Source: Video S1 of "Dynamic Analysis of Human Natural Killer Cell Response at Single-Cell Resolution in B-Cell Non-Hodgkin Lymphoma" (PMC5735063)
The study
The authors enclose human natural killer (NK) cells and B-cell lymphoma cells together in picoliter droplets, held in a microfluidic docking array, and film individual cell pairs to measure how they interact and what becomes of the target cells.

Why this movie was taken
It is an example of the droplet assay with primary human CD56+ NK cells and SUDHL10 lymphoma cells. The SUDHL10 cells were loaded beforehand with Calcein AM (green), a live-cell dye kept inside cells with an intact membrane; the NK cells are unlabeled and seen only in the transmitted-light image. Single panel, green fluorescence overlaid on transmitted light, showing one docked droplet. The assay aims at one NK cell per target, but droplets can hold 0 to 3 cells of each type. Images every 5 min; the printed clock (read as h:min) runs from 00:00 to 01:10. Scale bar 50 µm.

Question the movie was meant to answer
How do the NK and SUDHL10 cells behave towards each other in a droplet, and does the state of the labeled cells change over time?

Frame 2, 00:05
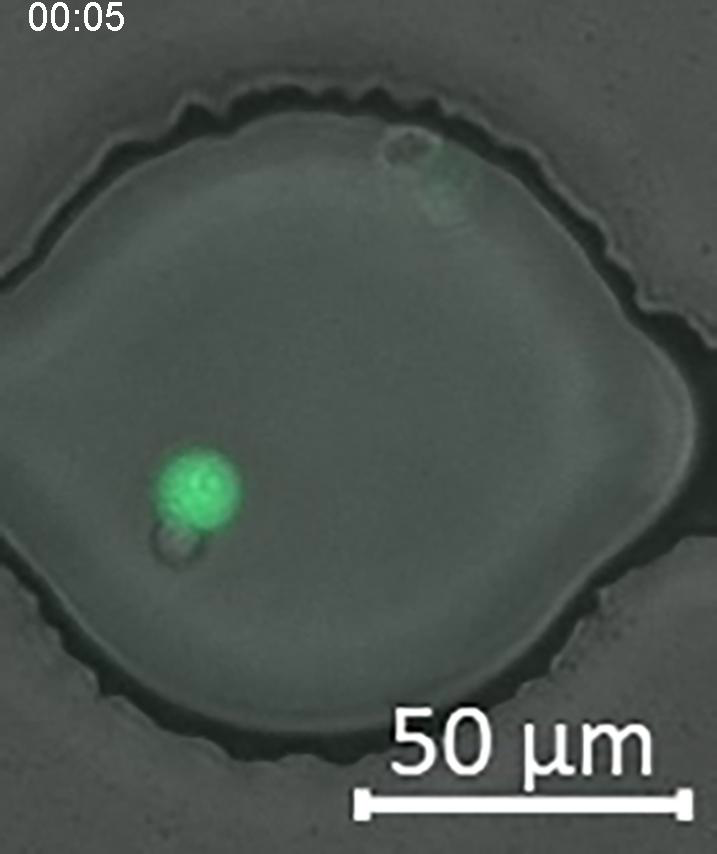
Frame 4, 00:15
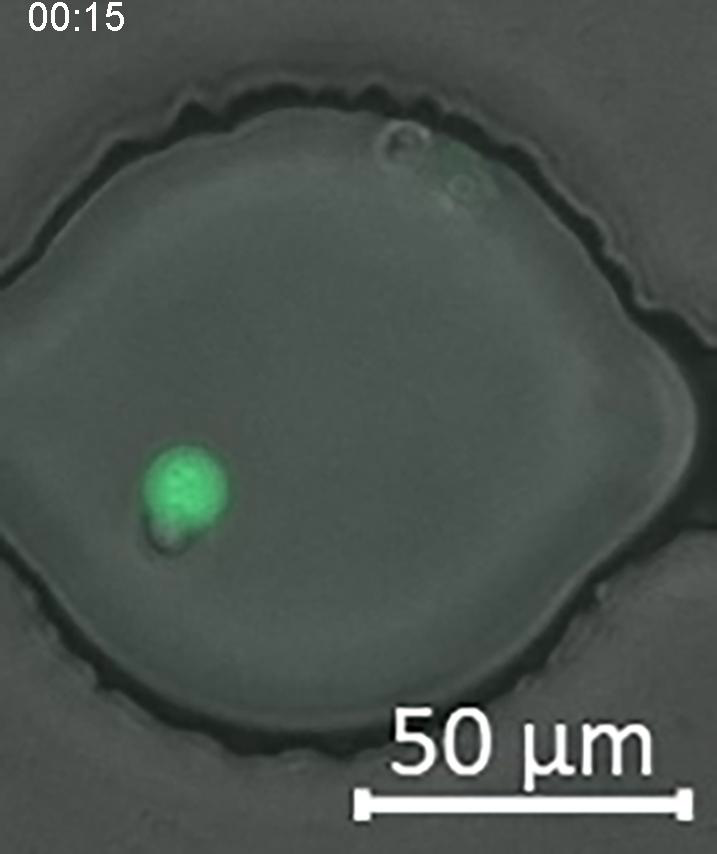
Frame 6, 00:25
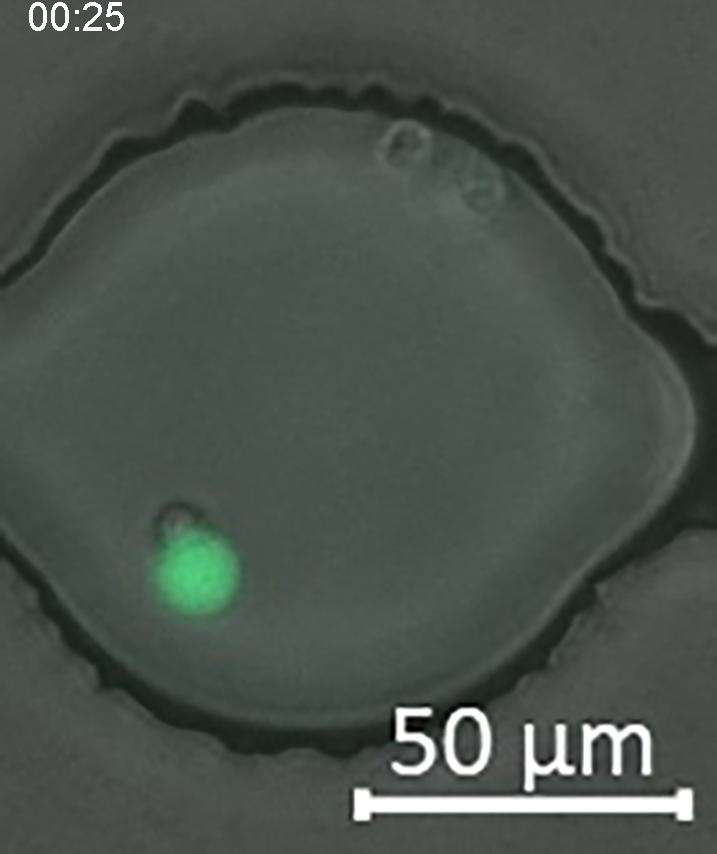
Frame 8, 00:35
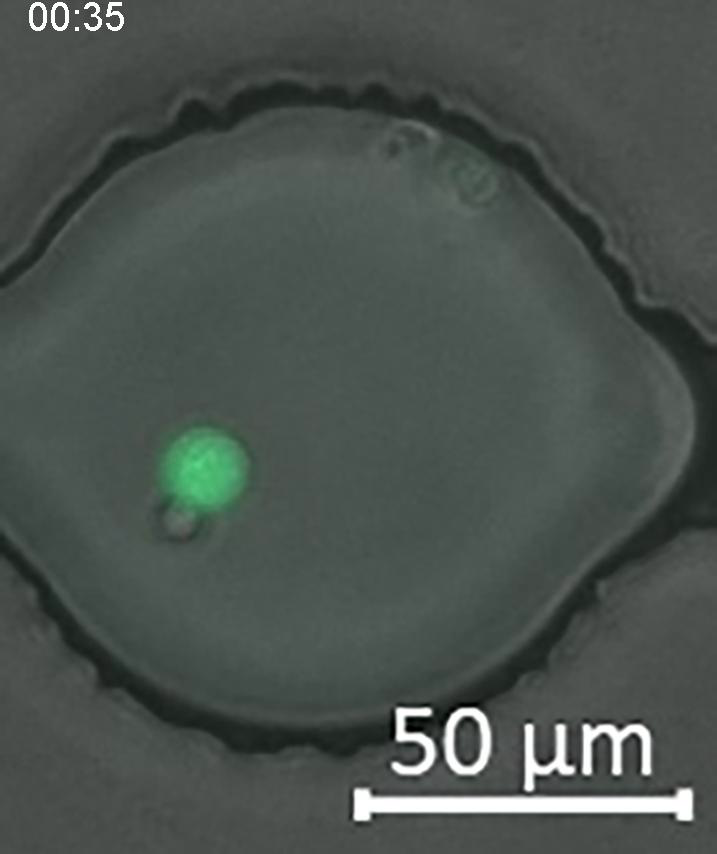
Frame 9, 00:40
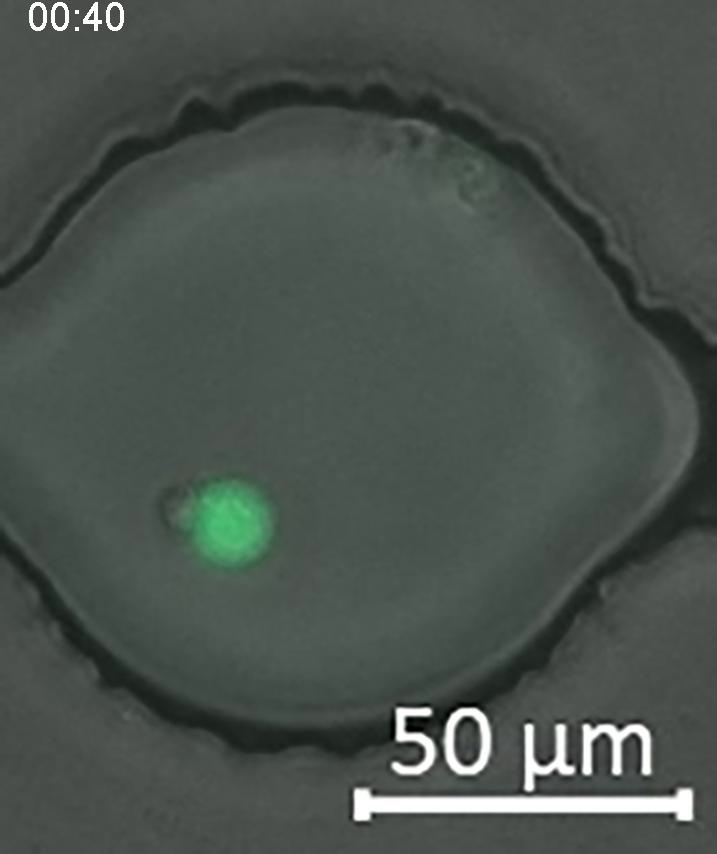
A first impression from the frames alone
The dim corpse acts as a built-in flow sensor and mostly rests while the live target swings. Frames: the live target makes wide swings by 00:35, 00:40, 00:55 and 01:00. The damaged body hardly moves through roughly 00:25-00:45 and again from about 00:50 to 01:10, after it has come to lie farther from its neighbour. The two swing together only early, by 00:05 and around 00:20-00:25. The small partner of the live target stays within a region of only a few micrometres for 70 min. Inference: droplet-wide flow cannot explain the later swings, so they may be driven locally by the small cell, which would act as an anchored, motile hinge moving a partner several times its volume. If generic, NK cells in droplets may handle targets mechanically rather than sit in a fixed synapse. The corpse's own swings by 00:05 and 00:50 show that the moved partner need not be alive.

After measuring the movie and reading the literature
Tumor cell swings around its small, still partner
In the one droplet filmed, a live lymphoma cell swings widely six times in 65 minutes around a small, nearly still partner (presumably a killer cell), but the nearby dead cell was against the droplet edge or apparently stuck while it rested, so it cannot tell us whether the killer cell or the fluid does the moving.

The test that would show what moves the target, a free bead in the same droplet, does not exist for this movie. With one droplet and one live pair, the driver stays untested.

What is seen is clear. A killer cell may hold a tumor cell still, crawl over it or move it; here the large live target swings about a small partner. In 6 of 13 intervals before death it moves 9-17 um and turns 79-167 degrees, while the partner moves 1.2-2.6 um. The stillest point of the pair lies at the small cell in 6 of 6 swings: axis fraction 0.02 (95% -0.08 to 0.12), where a freely turning pair should give about 0.67. Contact seems to persist in all 14 live frames. The trap shifts 1.3 um in the first interval and 0.1 um or less afterwards, so drift is not the cause. That the small cell is an NK held at a surface is inferred.

The first reader added that the neighbouring corpse mostly rests, so droplet-wide flow is excluded. The rest is real: the corpse moves under 2 um in 4 of the 6 swings. But in two of these four it lies against the droplet rim (centre 3.9-4.6 um away); in a third it and its debris hold place and texture within 0.3 um from frame 12 to 15 (r 0.70-0.81, empty patches at most 0.35), although a free body should diffuse micrometres; in the fourth it moved about 1.4 um and was stuck from then on. No swing occurs with a demonstrably free corpse at rest. The corpse is therefore a poor flow sensor, as the reader's own refuter foresaw.

Other measurements cut against an active reading. The corpse, which has no motility, moves up to 13 um and moves with the target in 2 of 6 swings. Lack of correlation between pairs (rho 0.07, n = 13) cannot exclude weak coupling. Texture in the middle rest is mixed (0.07-0.85). In its favour, a thermal hinge predicts 17-29 degrees per 5 min against 72 observed, but on assumed drag and without flow. Flow is known to turn cells in trapped droplets (PMC11536124).

The source paper, all seven figures included, reports contact and death, not pivoting. The nearest result is PMC3945532: NK cells scan targets while attached and occasionally drag them. What remains new is the geometry, a still small cell and a swinging target, in one pair. Imaging every few seconds with beads would decide between cell and flow.

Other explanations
1. Passive swing of a tethered target in local or intermittent flow (oil flow, stage moves between programmed positions): 0.4. For: oil-driven vortices rotate cells in trapped droplets (PMC11536124); the corpse itself swings. Against: no flow is documented here, trap steady to 0.1 um after frame 2, no pair synchrony (n = 13). Not excluded.
2. Thermal motion of a hinged target alone: 0.1. For: a free target would diffuse 4-8 um in 5 min. Against: 5 of 12 later steps are 79 deg or more, far above the hinge estimate; model dependent.
3. Free tumbling or uniform carriage of the whole pair: under 0.05. Pivot at 0.02 (-0.08 to 0.12) against about 0.67 expected.
4. NK crawling round a still target: under 0.05 as the main motion, since the large cell moves and the small one hardly does; sliding of the contact itself is not resolved.
5. Drift, focus or editing: under 0.03; the first interval alone has a 1.3 um frame shift.

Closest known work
PMC3945532 (opened), the nearest: in microwells 25% of activated and 8% of resting conjugates show motile scanning of the target; NK cells were occasionally seen dragging targets after conjugation (data not shown). Same: mechanically dynamic contacts, NK can move a target. Differs: there the NK travels; here the small cell is nearly still and the target swings, in a droplet, before death. What is left as new: only that geometry, in one pair.
PMC11536124 (passages opened): imposed oil flow rotates cells in trapped droplets. Same: trapped picoliter droplets; differs: flow is deliberate, no NK-target pairs.
PMC4657871 (passages opened): earlier paper with a similar droplet array; mentions random and directed motility; no swinging in the passages read.
PMC8385055 (passages opened): NK droplets imaged hourly; no pivoting in the passages read.

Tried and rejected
Green-excess segmentation of the corpse failed in several late frames, so it was read by hand. Template matching that included the droplet rim missed the plain 10-11 move (0.3 um reported against about 10 um); its mid-movie values are not used. Rim-free texture correlation in frames 6-10 was mixed (0.47, 0.85, 0.62, 0.07), so the middle rest is not perfect stillness and sticking is claimed only for frames 12-15. Phase correlation of the corpse box at 10-11 was uninformative (r 0.03). Target steps against trap shift: rho -0.20, p 0.53. Searches for swinging or pivoting conjugates found nothing closer than PMC3945532.

